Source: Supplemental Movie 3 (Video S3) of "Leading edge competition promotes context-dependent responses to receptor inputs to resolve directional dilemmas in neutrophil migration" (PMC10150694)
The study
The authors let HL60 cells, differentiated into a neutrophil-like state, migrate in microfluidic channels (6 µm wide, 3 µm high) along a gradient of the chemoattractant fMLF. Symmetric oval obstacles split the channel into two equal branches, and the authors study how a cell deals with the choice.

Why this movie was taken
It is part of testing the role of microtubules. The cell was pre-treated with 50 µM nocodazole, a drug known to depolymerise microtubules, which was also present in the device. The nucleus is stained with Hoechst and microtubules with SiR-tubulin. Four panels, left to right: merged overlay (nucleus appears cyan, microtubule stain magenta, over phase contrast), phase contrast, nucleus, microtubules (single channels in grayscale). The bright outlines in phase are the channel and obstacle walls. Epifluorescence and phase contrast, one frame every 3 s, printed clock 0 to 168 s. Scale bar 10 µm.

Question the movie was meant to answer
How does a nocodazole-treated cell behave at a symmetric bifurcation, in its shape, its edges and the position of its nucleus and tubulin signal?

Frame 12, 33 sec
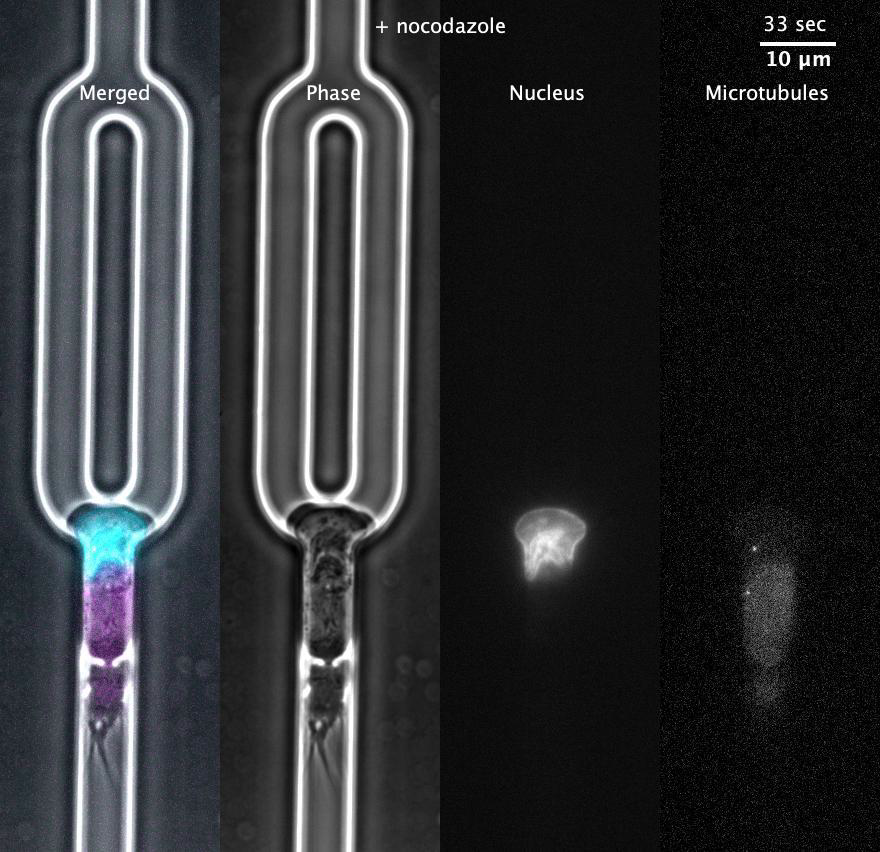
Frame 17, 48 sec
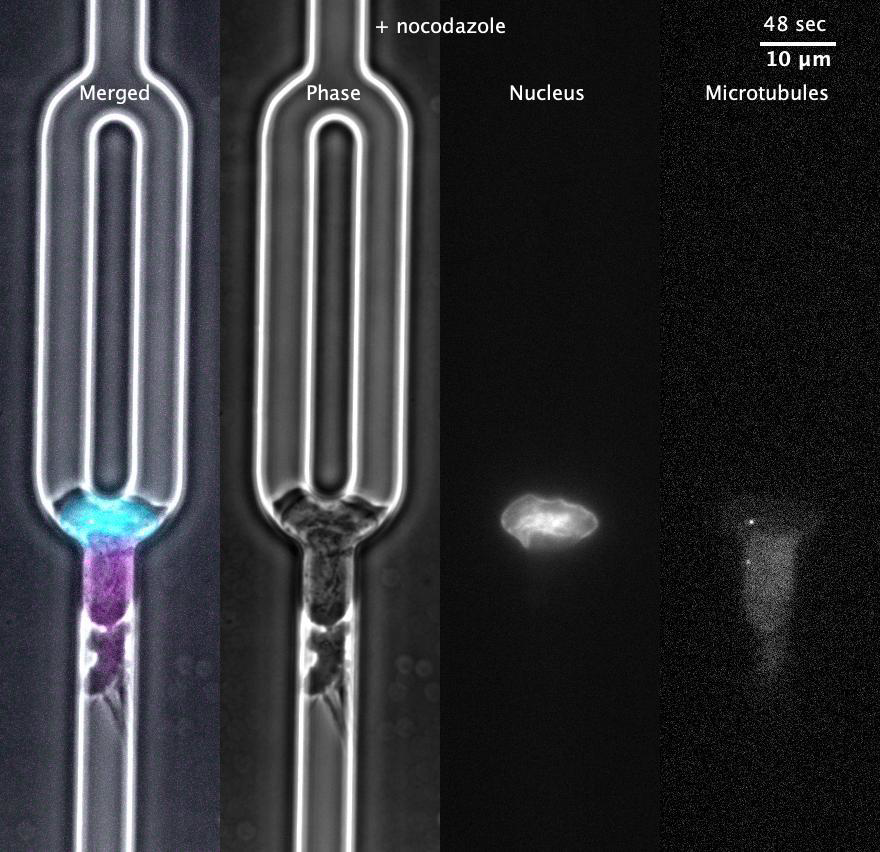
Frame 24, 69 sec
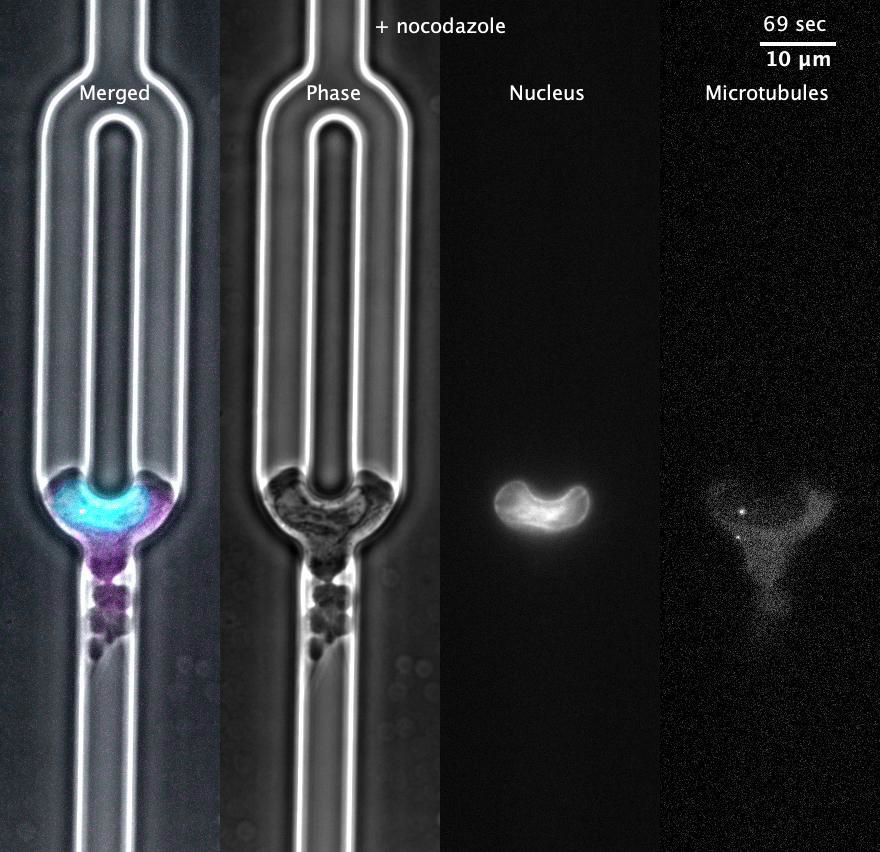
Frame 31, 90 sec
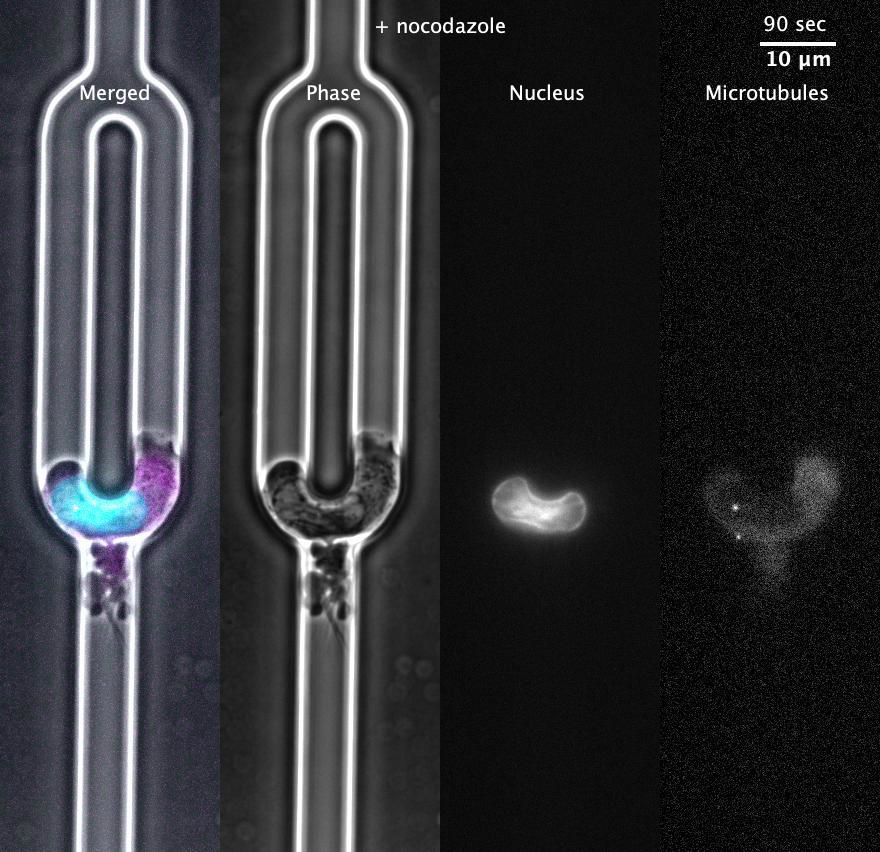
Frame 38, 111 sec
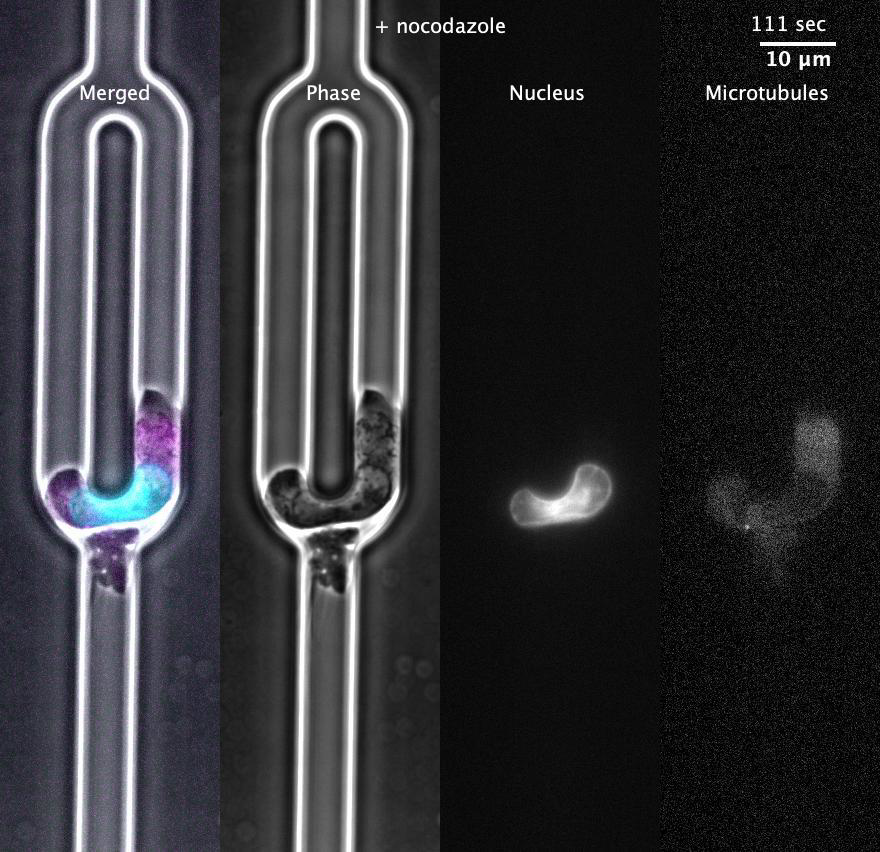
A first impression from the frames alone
The nucleus moves into one arm before that arm's front stalls, and the arm it clears wins. The right end of the nucleus starts to recoil at about 60 s and its left end rounds up in the left arm. Cytosol with diffuse tubulin then fills the right arm, and only at about 75 s does the left front, which had been leading, stop (frames). The nuclear shift therefore precedes the stall by roughly 15 s and points to the losing side. Inference: a large nucleus in a 3 µm high channel may act as a valve, plugging one arm and diverting rear-driven cytoplasm and front-building material to the other. Alternatively, the nucleus simply followed the early leader. The untreated cell in the notes also reversed its early leader, so the reversal itself may not depend on the drug.

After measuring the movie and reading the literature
Nucleus sits in the losing arm, this cell
In this one drug-treated cell the nucleus shifts about 2 µm into the left branch while cytoplasm pours into the right one, which wins; whether the nucleus causes this is untested, one of four scoreable cells does the opposite, and the paper's averages show the nucleus drifting toward the winning side.

The cause cannot be tested in these movies: that needs many cells with stained nuclei, enucleated cytoplasts, and front signalling in the same cell. What follows is what is seen.

A crawling neutrophil-like cell at a fork pushes a front into each arm, its nucleus bent around the post. The first reader saw the nucleus move left before the left front stalled, and proposed that it plugs that arm and diverts cytoplasm to the right, winning, arm.

Much of the description survives in this 1 nocodazole cell. The nuclear centre leans 0.1-0.35 µm left from about 39 to 63 s, then moves to 1.7 µm at 75 s and 1.9 µm at 81 s. The right nuclear end withdraws about 2 µm from 66 to 81 s; the earlier recoil is partly its tip curling. The left front stops at 75-78 s. Cytoplasm ahead of the nucleus grows from 3.2 to 8.6 µm on the right and stays near 3.4 µm on the left, and tubulin stain triples on the right. Drift and bleaching do not explain it.

The causal reading is not supported. The right front caught up in pace at 51-57 s, before the fast nuclear shift, and the left front did not slow further while the nucleus moved. Left-arm texture froze only when the front did. Evidence also goes the other way: the slight lean predates the crossover, and the pace gap narrowed again at 66-75 s. In untreated S2 the lean to the later loser begins before that front stops, though it peaks afterwards. In S5 bulk moves right before the left front stops.

Across movies, 3 of 4 scoreable cells lean to the losing arm; S8 does the opposite and S9 cannot be scored. Only main and S2 have stained nuclei; in S5 and S8 the nucleus is inferred. Such counts cannot establish a rule. S5 suggests the drug is not required.

The source paper tested the same variable in untreated cells: Fig. 2H shows the mean nuclear centre drifting toward the chosen side, and Fig. 2C-D shows late prediction only. The authors find no reliable pre-existing nuclear asymmetry. Supplemental Fig. 1E shows this very cell without remark.

My preferred account, at about 55%, is that front competition decides and nucleus and cytoplasm rearrange around it. That is inference. The idea that one-sided passage of rear cytoplasm tips slow contests stays open at about 10%.

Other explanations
1. Nuclear plug decides the loser (about 12%). For: lopsided flow and a 9-15 s lead over full stall; lean to the loser in 3 of 4 scoreable cells; S2 lean and S5 bulk shift begin before the stall. Against: pace crossover precedes the fast shift; the left front keeps 3.2-3.5 µm of cytoplasm ahead of the nucleus and left texture freezes only when the front does; in S2 the winning-side nuclear end retreats after the stall, not before; S8 opposite; population mean opposite. Untested: cytoplasts, pressure.
2. The nucleus simply followed the early leader, which then lost for other reasons (about 20%; the first reader's own alternative, and hard to separate from the best account). For: main and S2 nuclei lean to the early leader; S5's left leader likewise. Against: in the main movie the shift is fastest after the left had lost its speed advantage.
3. Nocodazole-specific (about 5%). For: in S2 the nucleus follows the tubulin focus into the winning arm within about 10 s, here it stays about 30 s. Against: S5, without drug, looks alike. One drug cell only.
4. Artefact (<5%): drift, tilt, threshold and bleaching checked. The 60 s onset is partly a curved-tip effect.

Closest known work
Nearest paper opened: PMC10150694 (the source). Same: this very cell is shown, and nuclear position is tested against direction. Differs: it does not describe this cell's transient loser-side shift or the one-sided passage of cytoplasm. What is left as new is only that single-cell description. 
PMC7265309 (opened, passages): dendritic cells keep one protrusion; nocodazole causes defective retraction and rupture. Differs: cell type, this cell retracts normally, no nuclear plug. 
PMC12757058 (opened, passages): protrusion competition in macrophages and endothelial cells; my search words hit only its reference list. 
PMC7217284 (Renkawitz 2019; tried, not available): nucleus as mechanical gauge along the path of least resistance, known only from the citation in a check. 
PMC12307229 (abstract only): nucleus placed behind the centrosome in dense confinement; no branch plug. 
Searches for a nuclear piston or plug at a branch gave no direct match; that is a limited search.

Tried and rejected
Fixed midline gave a false leftward bias of about 0.5 µm; removed by the tilt fit (checks vs 12, 36). My first report gave 0.59 / 0.44 µm/frame for 42-51 s; the values in a check give 0.63 / 0.38. Left-front detection in S2 failed at threshold 20 (jumps), so its pace crossover was not measured. S5 tracking is in pixels and the stimulation circle disturbs early frames. S1 has no nuclear label; S9 has the pale region in both arms and bulk in the stem. S4, S6, S7 not opened (limit of 5).

